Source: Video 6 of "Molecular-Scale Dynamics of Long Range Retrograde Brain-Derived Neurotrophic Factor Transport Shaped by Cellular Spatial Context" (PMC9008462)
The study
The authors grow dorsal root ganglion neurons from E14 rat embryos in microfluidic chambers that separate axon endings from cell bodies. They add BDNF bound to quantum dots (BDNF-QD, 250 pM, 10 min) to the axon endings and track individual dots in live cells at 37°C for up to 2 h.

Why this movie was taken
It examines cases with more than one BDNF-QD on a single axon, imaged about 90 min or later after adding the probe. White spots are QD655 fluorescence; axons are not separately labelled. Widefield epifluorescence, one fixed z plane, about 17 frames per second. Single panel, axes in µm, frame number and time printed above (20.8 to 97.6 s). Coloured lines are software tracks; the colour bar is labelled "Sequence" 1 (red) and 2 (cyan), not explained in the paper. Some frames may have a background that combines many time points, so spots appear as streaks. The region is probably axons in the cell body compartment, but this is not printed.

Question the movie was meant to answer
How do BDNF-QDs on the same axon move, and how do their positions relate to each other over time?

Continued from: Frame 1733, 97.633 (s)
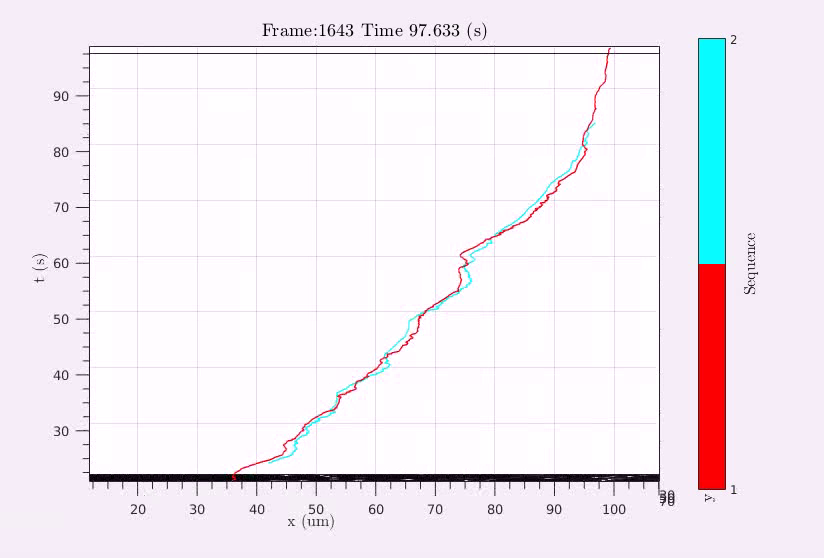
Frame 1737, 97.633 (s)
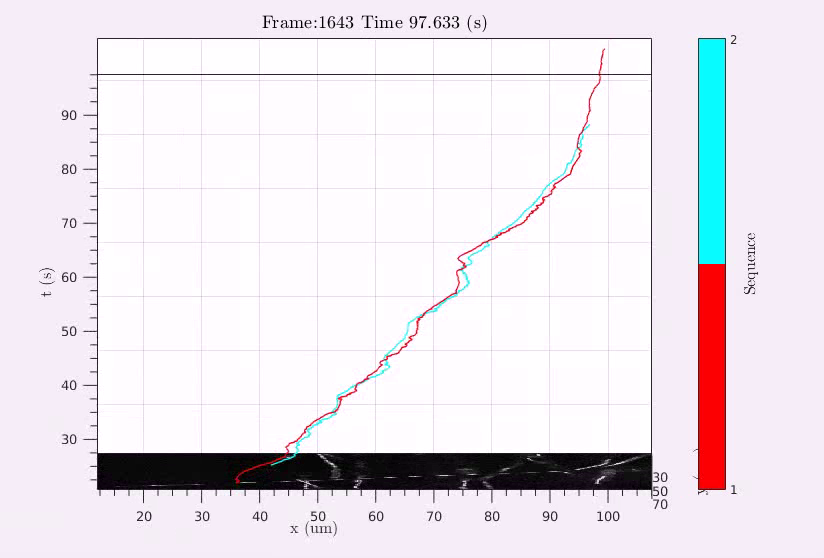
No new transport is recorded: the clock stays at 97.6 s, and the view only tilts back enough to show the time projection beneath the finished tracks. The stop-and-go pattern and the 55–61 s halt are unchanged.

The start of the first track adds one detail. That BDNF cargo jitters almost in place for about a second before its opening run of roughly 8 µm in 3–4 s. So the sprint I described began from a brief pause, as if retrograde motors had just regained net progress, though the cause is not visible. The second track starts only after the sprint is under way, but in the live images both spots were present from the beginning and left within about half a second of each other, near 22 s. The two cargoes therefore started as well as stopped together.

The projected path also continues behind this starting point, so QD cargo probably used the same axon outside the tracked interval, either this pair earlier or other endosomes.

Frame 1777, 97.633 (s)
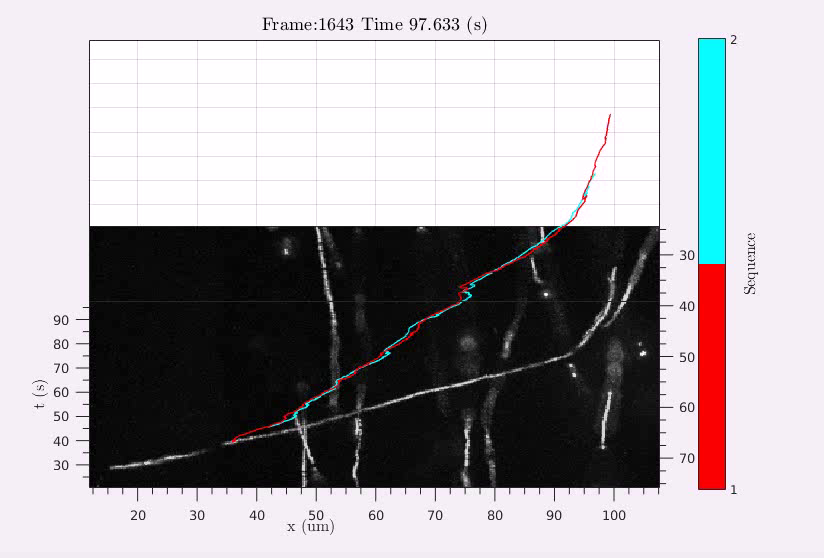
No new transport is recorded, since the clock is still at 97.6 s, but the view tilts back until the time projection shows the axons' routes almost face-on. The convoy's axon stays sharp along nearly its whole length, while several QD paths running roughly across it turn broad and dim near the crossings. Those axons therefore probably pass over or under it, outside the focal plane. QDs moved along these crossing paths in the live images, and at least one travelled opposite to the others, so the axons need not all run toward their cell bodies in the same direction.

The match with stalls is suggestive: crossings near 47, 53 and 75 µm lie close to the holdups at about 26–29, 34–36 and 55–61 s. Contact there might deform the axon or its microtubules, but the slow phases near 61 and 66 µm have no visible crossing, although axons without QDs would be invisible.

The convoy's path looks mostly continuous behind the first track's start as well. A faint stretch remains just behind that start, possibly from QD blinking.

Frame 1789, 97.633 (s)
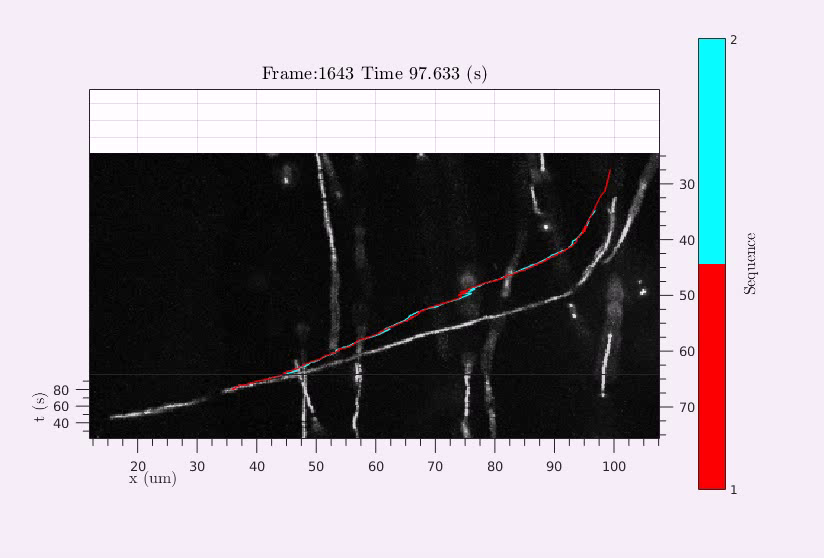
No new transport is recorded: the clock stays at 97.6 s, and the view tilts closer to face-on, so the two tracks largely collapse onto one line shaped like the axon's path. At the long stall near 75 µm, the zigzags shrink into a short segment about 2 µm long, running along the axon and not across it. The BDNF cargoes were therefore shuffling back and forth lengthwise while held, as opposing or slipping motors, or a stretchy link between them, would produce.

The route itself measures roughly 73 µm, including about 13 µm beyond the bend, which supports the earlier average of about 0.9 µm/s and a slower final stretch. A second QD path converges on the convoy's axon just past the bend. It is probably a neighbouring axon touching or running alongside, but it could be a branch. Crowding there might contribute to the late slowing, but that is a guess.

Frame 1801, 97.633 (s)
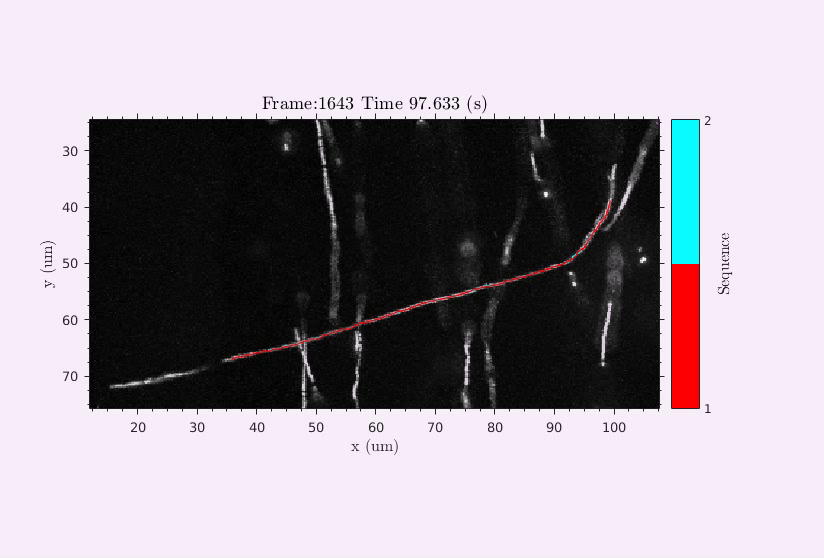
No new transport is recorded: the clock is still at 97.6 s, and the plot ends face-on, with time collapsed. The two BDNF cargoes shared one route so closely that the first track almost entirely covers the second, and the zigzags at the long stall near 75 µm vanish into it. This supports lengthwise shuffling within one axon, though a tight bundle could look the same.

The sideways bows I took as hints of a neighbouring microtubule do not stand out here, so they now carry little weight. Passing remains possible, because microtubules in axons lie closer together than widefield imaging resolves.

Crossing axons also look less convincing as obstacles: QD paths cross near 57 and 79–80 µm, where the cargoes appear to have been running fast. The best reading is two carriers moving stop-and-go as a convoy. Their simultaneous starts and stops, a gap that never exceeds about 2 µm and a leader that slips back when it gets too far ahead favour a flexible link, but shared local resistance is not excluded.

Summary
Sensory axon endings take up BDNF and, as other work shows, dynein carries it toward the cell body in signalling endosomes. Here two BDNF-QDs travel the same way along one narrow, unlabelled path, probably a single axon. Retrograde direction is inferred from where the probe was applied. The first track covers about 73 µm from 20.8 to 97.6 s (roughly 0.9 µm/s); the second is linked only from about 24 to 84 s, but both spots are visible from the first frame almost to the end. They leave together near 22 s and sprint at about 2–3 µm/s. They then alternate runs with slow phases at about 26–29, 34–36, 41–43 and 46–50 s. They stall from about 55 to 61 s, each slipping back about 1 µm, and then run at nearly 2 µm/s. After the bend, from about 80 s, they progress at about 0.5 µm/s. Their gap repeatedly closes below resolution and reopens, but never clearly exceeds about 2 µm. When the gap is wide, the leader often stops or slips back. This fits two motor-driven carriers in a loosely coupled convoy.

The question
The movie answers this partly. It shows clearly that both BDNF-QDs move stop-and-go in one direction and stay within about 2 µm while sharing a route. The 75.0 s frame shows the close pair on overlapping tracks, the edge-on plot at 97.6 s shows shared runs and stalls, and the face-on plot shows the common path. The changing gap rules out a rigid carrier and shows no lasting fusion. The tracks exchange lead about six times, but always when the spots lie within about 1 µm or merge; no resolved spot is seen to pass the other, and identity swaps are at least as likely as overtaking. Front and rear speed up and slow down at the same time, and do not take turns at one place, which favours flexible coupling over a point obstacle. Shared resistance along a stretch of axon remains possible, and this is one pair, possibly selected.

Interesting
First, the cargoes start and stop nearly together, and the leader recoils after getting about 2 µm ahead, at about 41, 56, 86 and 93 s. This could mean a tether, one deformable, tubular endosome, or a constrained axon stretch. I am confident of the joint movement and the recoil, not of the cause. Two-colour BDNF-QDs with a membrane label would test coupling, and comparing unrelated cargoes at the same places would test local obstacles.

Second, during the 55–61 s halt the cargoes shuffle back and forth along the axon. The follower stops first and the leader about 1.7 s later, so the follower is not simply blocked. Dynein and kinesin may be in a tug-of-war, motors may be slipping, or a link may be recoiling. The halt is certain and the reversals are likely real, because the spots stay separate during most of them and a single BDNF-QD in another movie of the same paper also shuffles lengthwise while slowed. Acute motor inhibition would test the mechanism, and distinctly coloured QDs would settle which cargo leads.

Third, the pair travels more slowly past the bend, where another QD path converges. Curvature, microtubule ends or axon crowding might slow cargo. I am fairly sure of the slowing and unsure of the cause. Live axon and microtubule labels, with many cargoes in straight and curved microchannels, would test it.

